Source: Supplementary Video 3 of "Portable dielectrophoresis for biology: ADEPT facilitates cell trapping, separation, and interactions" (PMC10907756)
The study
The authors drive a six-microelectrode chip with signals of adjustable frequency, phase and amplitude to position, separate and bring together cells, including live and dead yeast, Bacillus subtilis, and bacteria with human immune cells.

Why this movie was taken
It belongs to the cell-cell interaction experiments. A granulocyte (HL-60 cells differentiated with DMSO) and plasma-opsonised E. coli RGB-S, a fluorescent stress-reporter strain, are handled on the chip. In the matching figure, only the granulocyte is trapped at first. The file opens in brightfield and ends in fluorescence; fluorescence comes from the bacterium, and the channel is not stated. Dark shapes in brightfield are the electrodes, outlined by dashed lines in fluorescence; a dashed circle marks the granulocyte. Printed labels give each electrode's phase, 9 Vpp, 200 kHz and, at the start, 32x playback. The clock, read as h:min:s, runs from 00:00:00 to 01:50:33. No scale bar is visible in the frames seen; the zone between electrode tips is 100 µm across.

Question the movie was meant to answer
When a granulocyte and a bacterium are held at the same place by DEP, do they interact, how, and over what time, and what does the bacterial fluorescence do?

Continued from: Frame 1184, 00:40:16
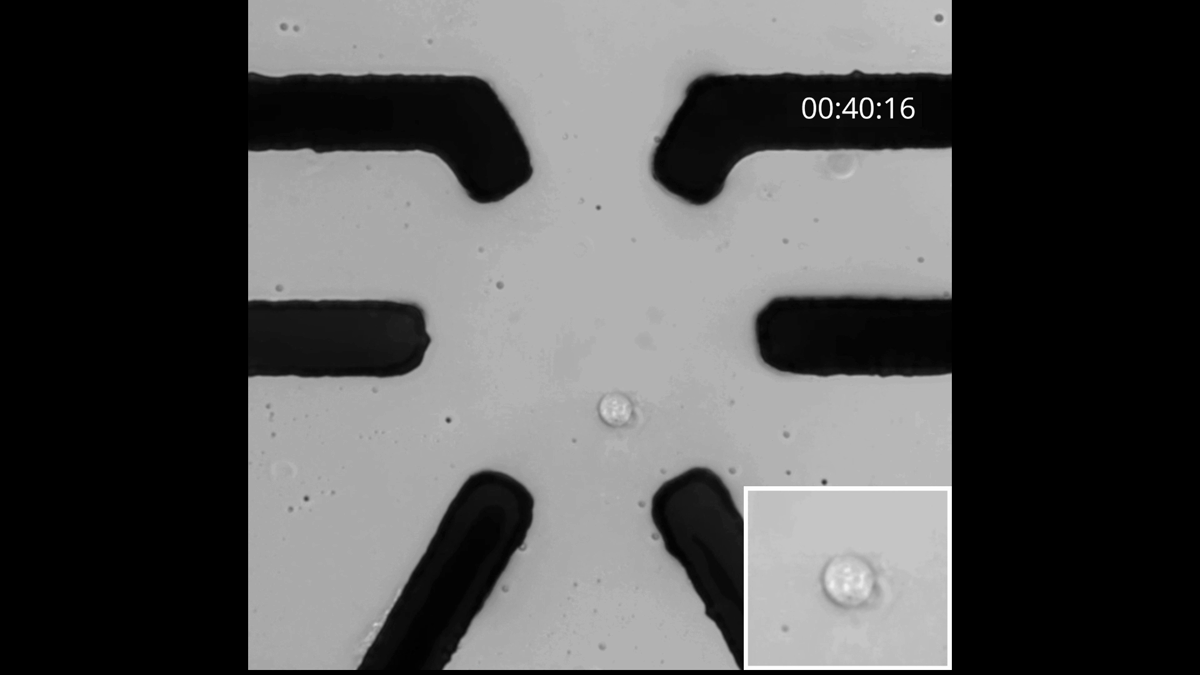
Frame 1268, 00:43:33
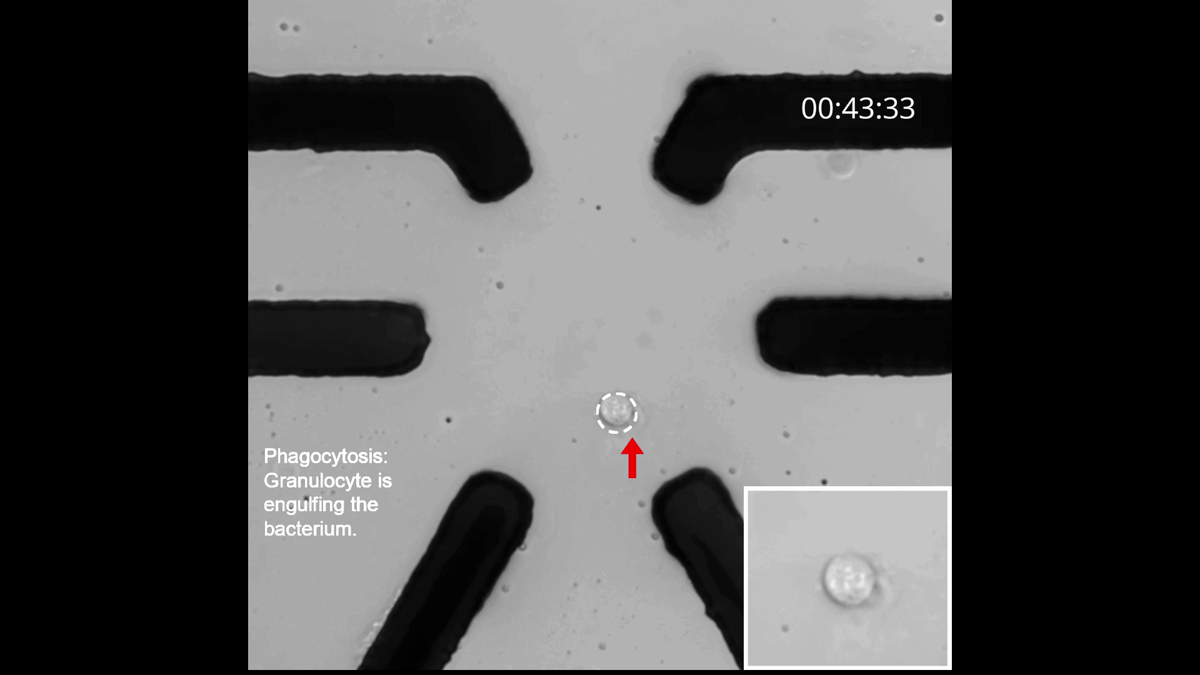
The granulocyte is now reported to be engulfing the *E. coli*, and the arrow again marks the flank where the fluorescent spot lay. The cell itself shows no distinct step of uptake. Its body stays round and in place, and the thin fringe along that flank remains, slightly variable in contrast, without visibly closing around a rod.

If engulfment is under way, Fc and complement receptors would be binding opsonins patch by patch, with actin assembly pushing thin membrane over the bacterium. The fringe fits such a fold, but also a bacterium merely held at the surface.

I leaned too far earlier in reading the lack of a clear cup as slow or no uptake: a rod typically about 1 by 2 µm needs little membrane, so an 11 µm cell could take it in while staying round. About three seconds of clock time pass, and the view may be held under the caption, so the rate of uptake cannot be read.

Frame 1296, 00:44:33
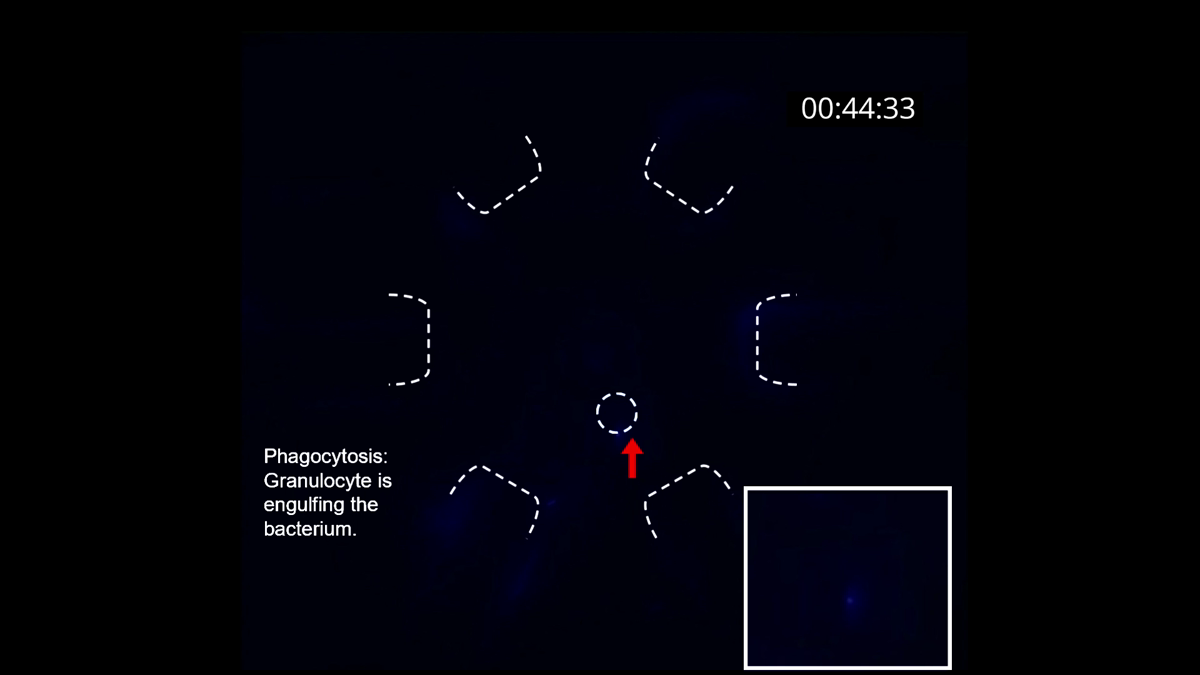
The *E. coli* is still with the granulocyte and still fluorescent. In the magnified view its compact point falls just inside where the cell's lower rim lay in brightfield. That fits a bacterium under a closing cup or newly inside, but a flat projection would look the same if it were stuck above or below the cell edge. The granulocyte is unseen, and small misalignment between views could shift the point across the membrane.

Against the fixed glow of the electrodes, the bacterium has moved about 4 µm since the previous fluorescence view, from the side of the lower flank to a place below the cell centre. It has therefore stayed near the cell edge without being fixed to one spot on it. It may have rolled along the membrane, turned with the cell, or drifted in a loose trap. It has also left the part of the rim where the fringe sat, which weakens the fringe as a cup around it.

The persisting signal argues against complete loss of reporter fluorescence, but does not show that the bacterium is alive or newly stressed. Another faint spot near a lower electrode may be a second bacterium away from the granulocyte, so fluorescence alone does not mark phagocytosis. The clock also briefly steps backward, so it cannot time uptake.

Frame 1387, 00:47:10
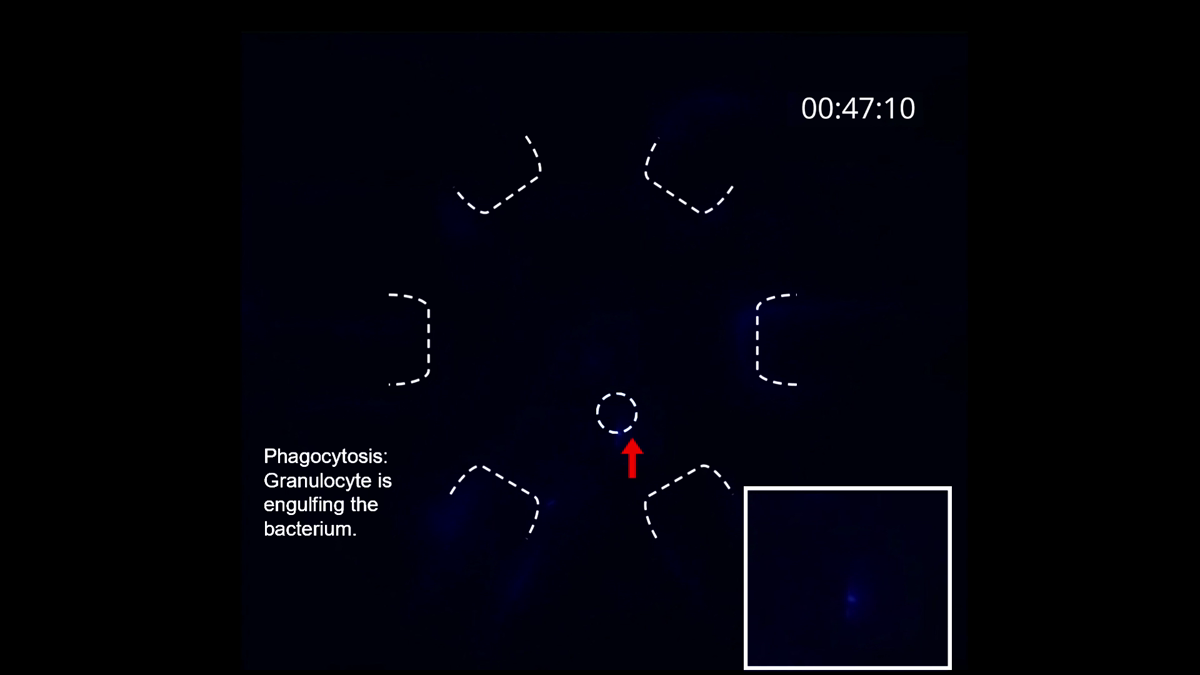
The *E. coli* stays restrained at the granulocyte's lower rim, and its fluorescence neither builds nor fades beyond flicker. The compact point keeps its place just inside that rim, with no steady movement toward the cell centre. A free bacterium would swim or diffuse away, so something is holding it: opsonin-receptor bonds, a membrane cup, the DEP field or the surface. The other faint spot, near a lower electrode, is just as still, so immobility alone does not show that the granulocyte has gripped its prey.

The steady signal gives no sign of reporter induction or of quenching. In neutrophils, oxidants and granule enzymes reach a bacterium as the phagosome seals and matures, but fluorescent protein can outlast the bacterium's viability, so neither survival nor killing follows. The clock advances by about three seconds overall but again steps backward, so this stability cannot be placed at a definite stage of the reported engulfment.

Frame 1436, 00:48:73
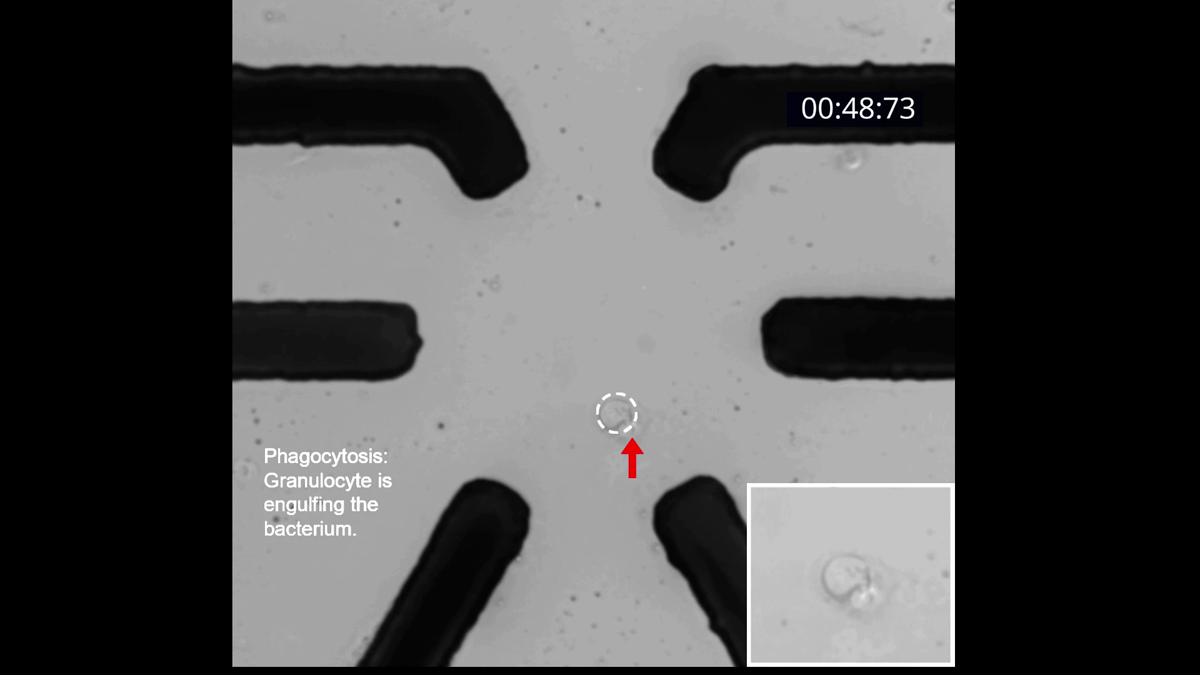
The granulocyte now appears with a distinct notch in its lower flank, and a bright, refractile body about 5 µm across sits in or against it. A phagocytic cup could look like this: opsonin-bound receptors drive local actin assembly, bending the membrane and pushing lobes around prey while the rest of the cell stays round. The body is too large for one typical rod, though. It may include a membrane lobe, a bleb or a focus halo, and sealing is not shown.

The last fluorescent point fell within a few micrometres of the notch, so a bacterium could be there, but the link is weak. This is a separate recording, slightly enlarged and softer in focus, with a different scatter of specks, and the granule pattern inside the cell does not carry over from the brightfield view before the fluorescence. The notch may belong to another time, so neither its speed nor its order relative to the fluorescent views can be read.

The bacterial signal disappeared with the background during a blank transition, so it was not quenched.

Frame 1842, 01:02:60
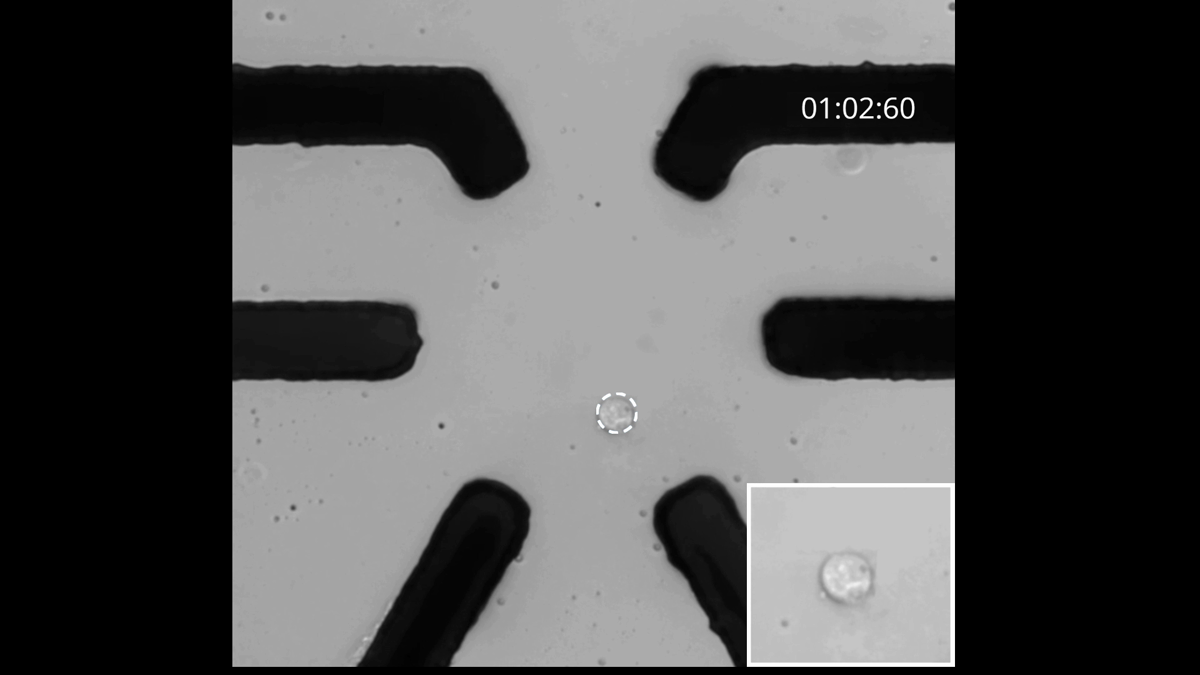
The granulocyte fills its notch and rounds up. The notch and refractile body hold steady for about three seconds of clock time; then the body shrinks into the flank and the outline becomes nearly circular over roughly 2.5 seconds, or about 80 s if 32x applies. The cell stays round for the remaining eight. A cup closing over prey, with cortical tension then restoring the sphere, would look like this. A retracting bleb would too, and focus sharpens during the same seconds, so part of the change may be optical.

The cell's interior argues against placing this after the fluorescence. By the end, a bright streak near the former notch, a dark vacuole-like spot and a bright granule on the opposite rim lie where they did in the movie's opening view. The pattern does not match the last brightfield view before the fluorescence. The contents drifted steadily between those two earlier views, so a chance return is unlikely. This footage was probably recorded next to the opening view, most simply just before it. The rounding would then precede the reported encounter, and it cannot be taken as uptake of that *E. coli*.

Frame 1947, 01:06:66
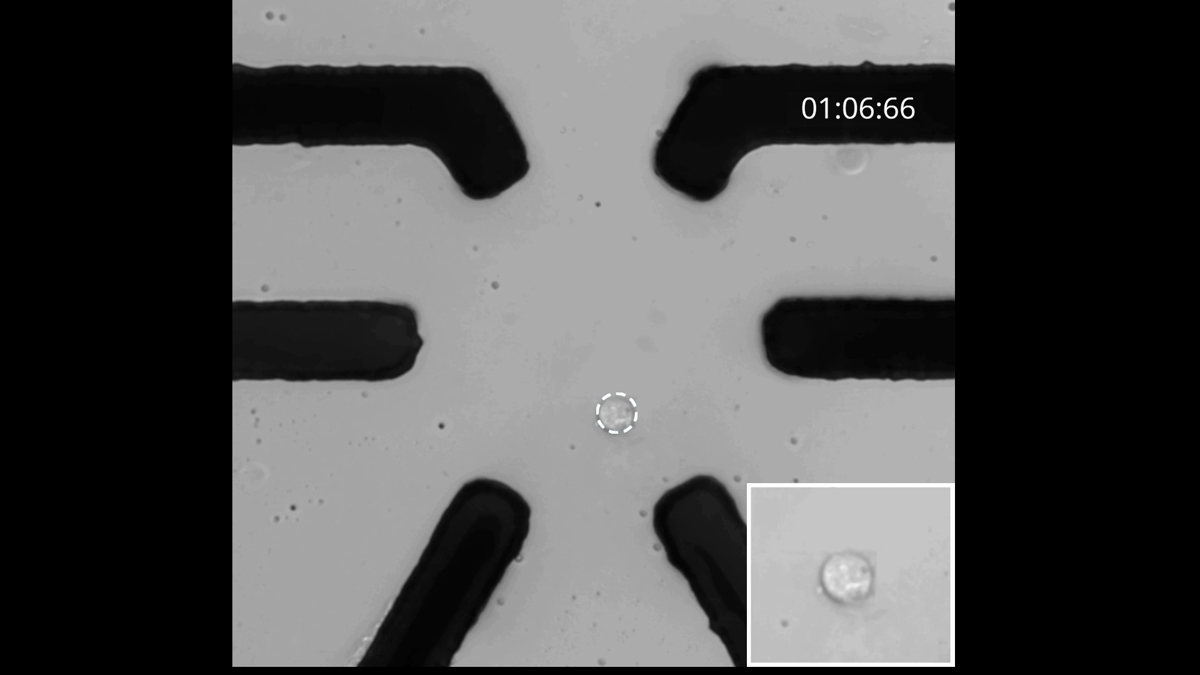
The granulocyte holds a rounded resting shape. Its outline stays smooth and nearly circular, it keeps its place between the lower electrodes, and neither the notch nor the refractile body returns.

The change is inside the cell, and it runs toward the movie's opening view. The bright streak near the former notch, the dark spot near the opposite rim and the small rim granule settle still closer to their places there, and the match becomes better than at any earlier point in this recording. Granules and nuclear lobes keep shifting in a living neutrophil, so such close agreement points to two recordings made close together in time. The simplest order is notch, rounding, then the opening view of the supposedly lone granulocyte. The bright streak was therefore already present in that opening view, which weakens it as the border of a phagosome formed around the *E. coli* reported later.

About four seconds of clock time pass, roughly two minutes if 32x applies. *E. coli* cannot be identified here, so its location and stress state need the fluorescence view.

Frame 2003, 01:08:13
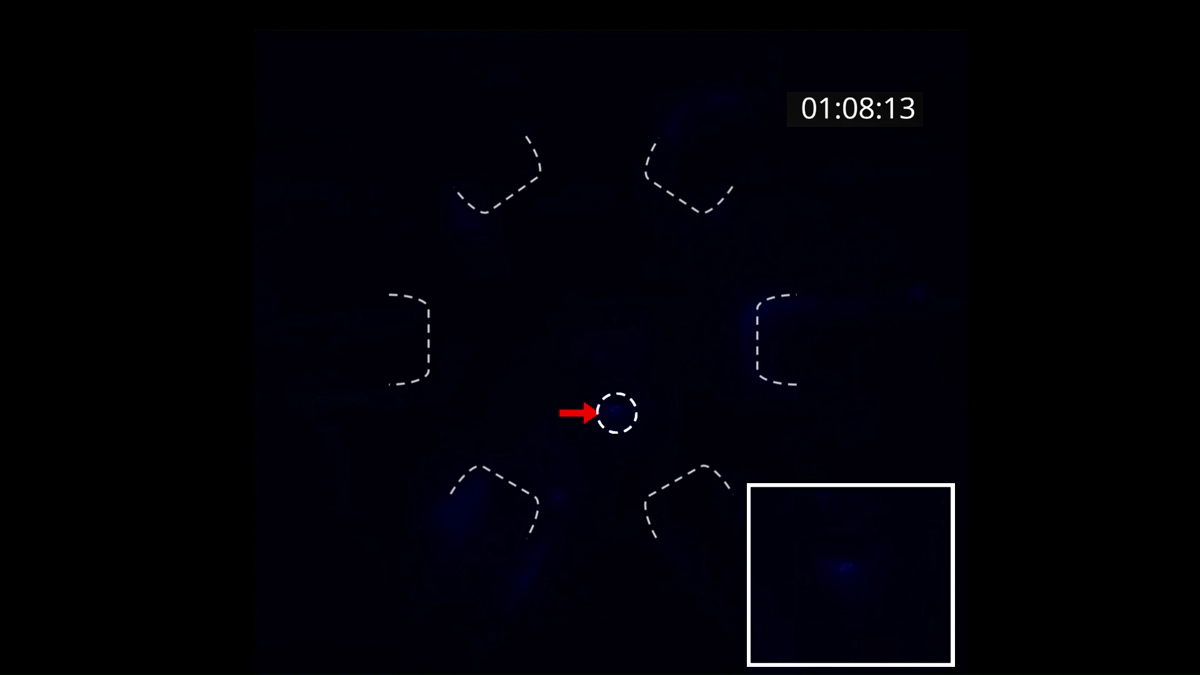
The *E. coli* now projects near the granulocyte's centre, so it may have been taken in. Against the fixed glow of the electrodes its fluorescence lies about 7 µm from its place at the lower rim in the previous fluorescence view, more than the misalignment between views can explain. Inward displacement is what a sealed phagosome would produce as the actin cup disassembles and the vacuole moves deeper. A bacterium sliding over or under the cell would project there too, and the granulocyte itself is unseen.

The rounding seen in brightfield gives little extra support, since that footage matches the opening view and may precede the encounter. The point also lies about 5 µm from the bright streak at the former notch, so the streak does not mark a phagosome around it.

The signal is fainter than before, with a small, slightly elongated core about 3 µm long and a soft halo. That suits one intact rod, blurred by focus or by the granular cytoplasm, better than a lysed cell. Detectable reporter argues against complete quenching, but shows neither survival nor new stress induction. The movement itself is not seen, and its speed is unknown.

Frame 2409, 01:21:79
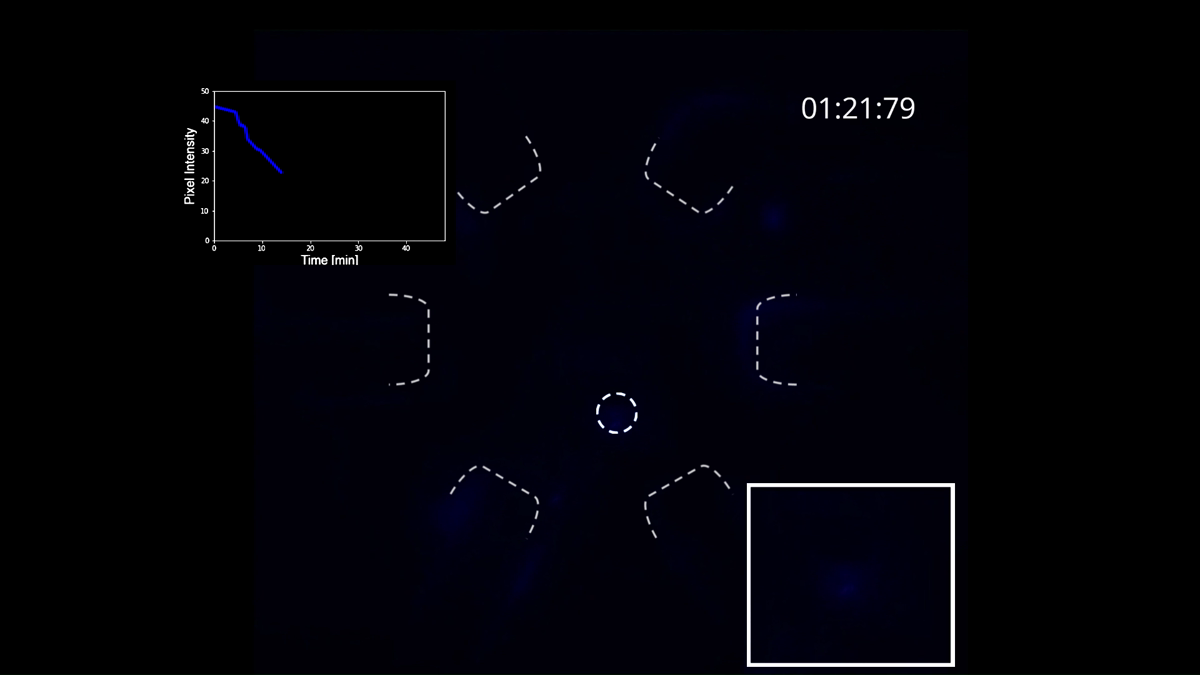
The *E. coli* is losing reporter fluorescence while its projection stays inside the marked granulocyte. The plotted intensity slips from about 45 to 43 over four to five minutes, drops to about 34 by seven, then falls steadily to 23 by 14 minutes. Meanwhile the spot blurs and travels about 4–5 µm back toward the lower rim, undoing much of its earlier inward shift. A displacement that reverses is weaker evidence for a vacuole drawn into the cell. A phagosome moving in mobile cytoplasm, a turning cell or a bacterium sliding over the surface would all fit.

In other neutrophil-like cells, oxidants derived from NADPH oxidase and myeloperoxidase reach the cytosol of engulfed *E. coli* within seconds, and earlier bleaching of GFP in engulfed bacteria pointed to hypochlorous acid (PMC5839695). Such an attack could cause this loss, but so could movement out of focus, because light around the point increases early on while its core fades. In the picture the point loses only about a quarter of its contrast, less than the plot implies.

Field glow stays steady and a faint stationary spot by a lower electrode loses about a fifth, so lamp loss does not explain the fall. Nothing shows net reporter build-up or proves death. The plot runs at roughly 1.2 real minutes per clock second.

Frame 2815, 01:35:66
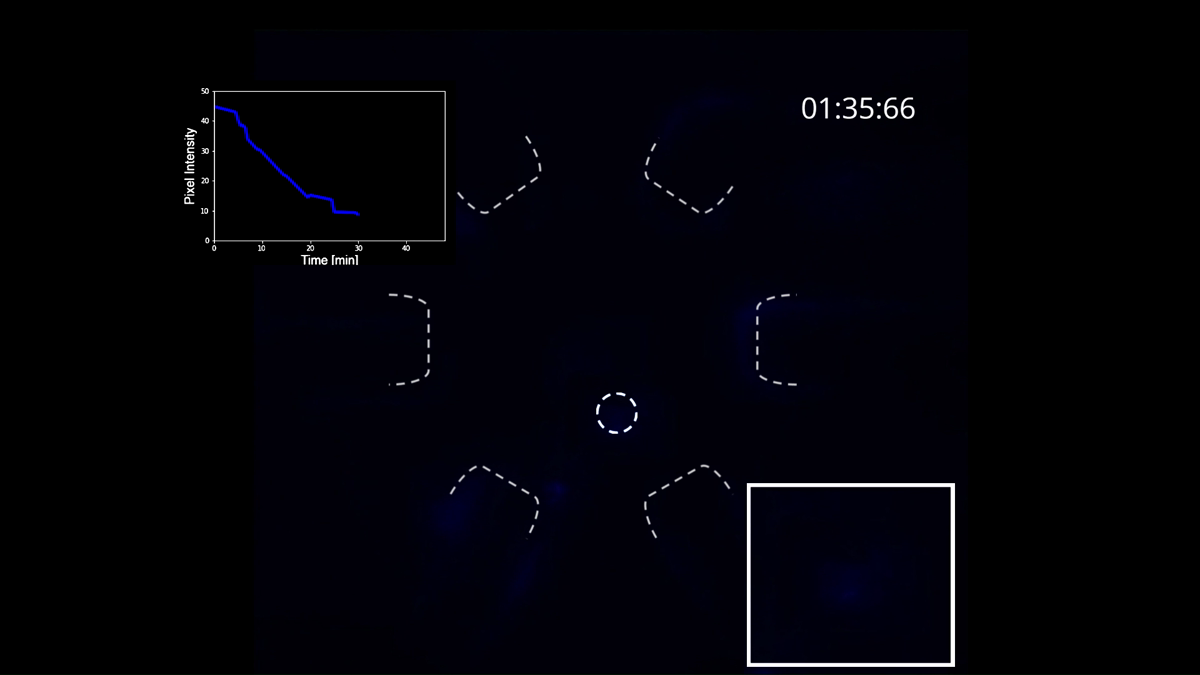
The *E. coli* has lost about four-fifths of its plotted reporter signal while its remaining glow stays at the granulocyte's lower part. Intensity falls from 23 to about 15 by 19–20 minutes, nearly levels off, drops abruptly to about 9.5 near 25 minutes, then stays near 9 to 30 minutes. The spot is now a diffuse patch lying near the lower rim, with no track leading out of the cell. The picture fades more gently than the plot, keeping about half the starting contrast, so the size of the loss depends on how it was measured.

The caption calls this lysis. In a phagosome, a breached envelope would expose the reporter to oxidants, acid and proteases, so the late drop could be sudden leakage and destruction. Oxidation or acid quenching could also dim an intact bacterium, and focus drift could produce both blur and step.

Beside a lower electrode a second, elongated fluorescent body appears next to the faint stationary spot at about 19–21 minutes, then brightens until nearly 29 minutes while the original spot fades slowly. It is probably another bacterium arriving or coming into focus. It shows that free fluorescent cells can still be detected now, although it is not a matched control for bleaching.

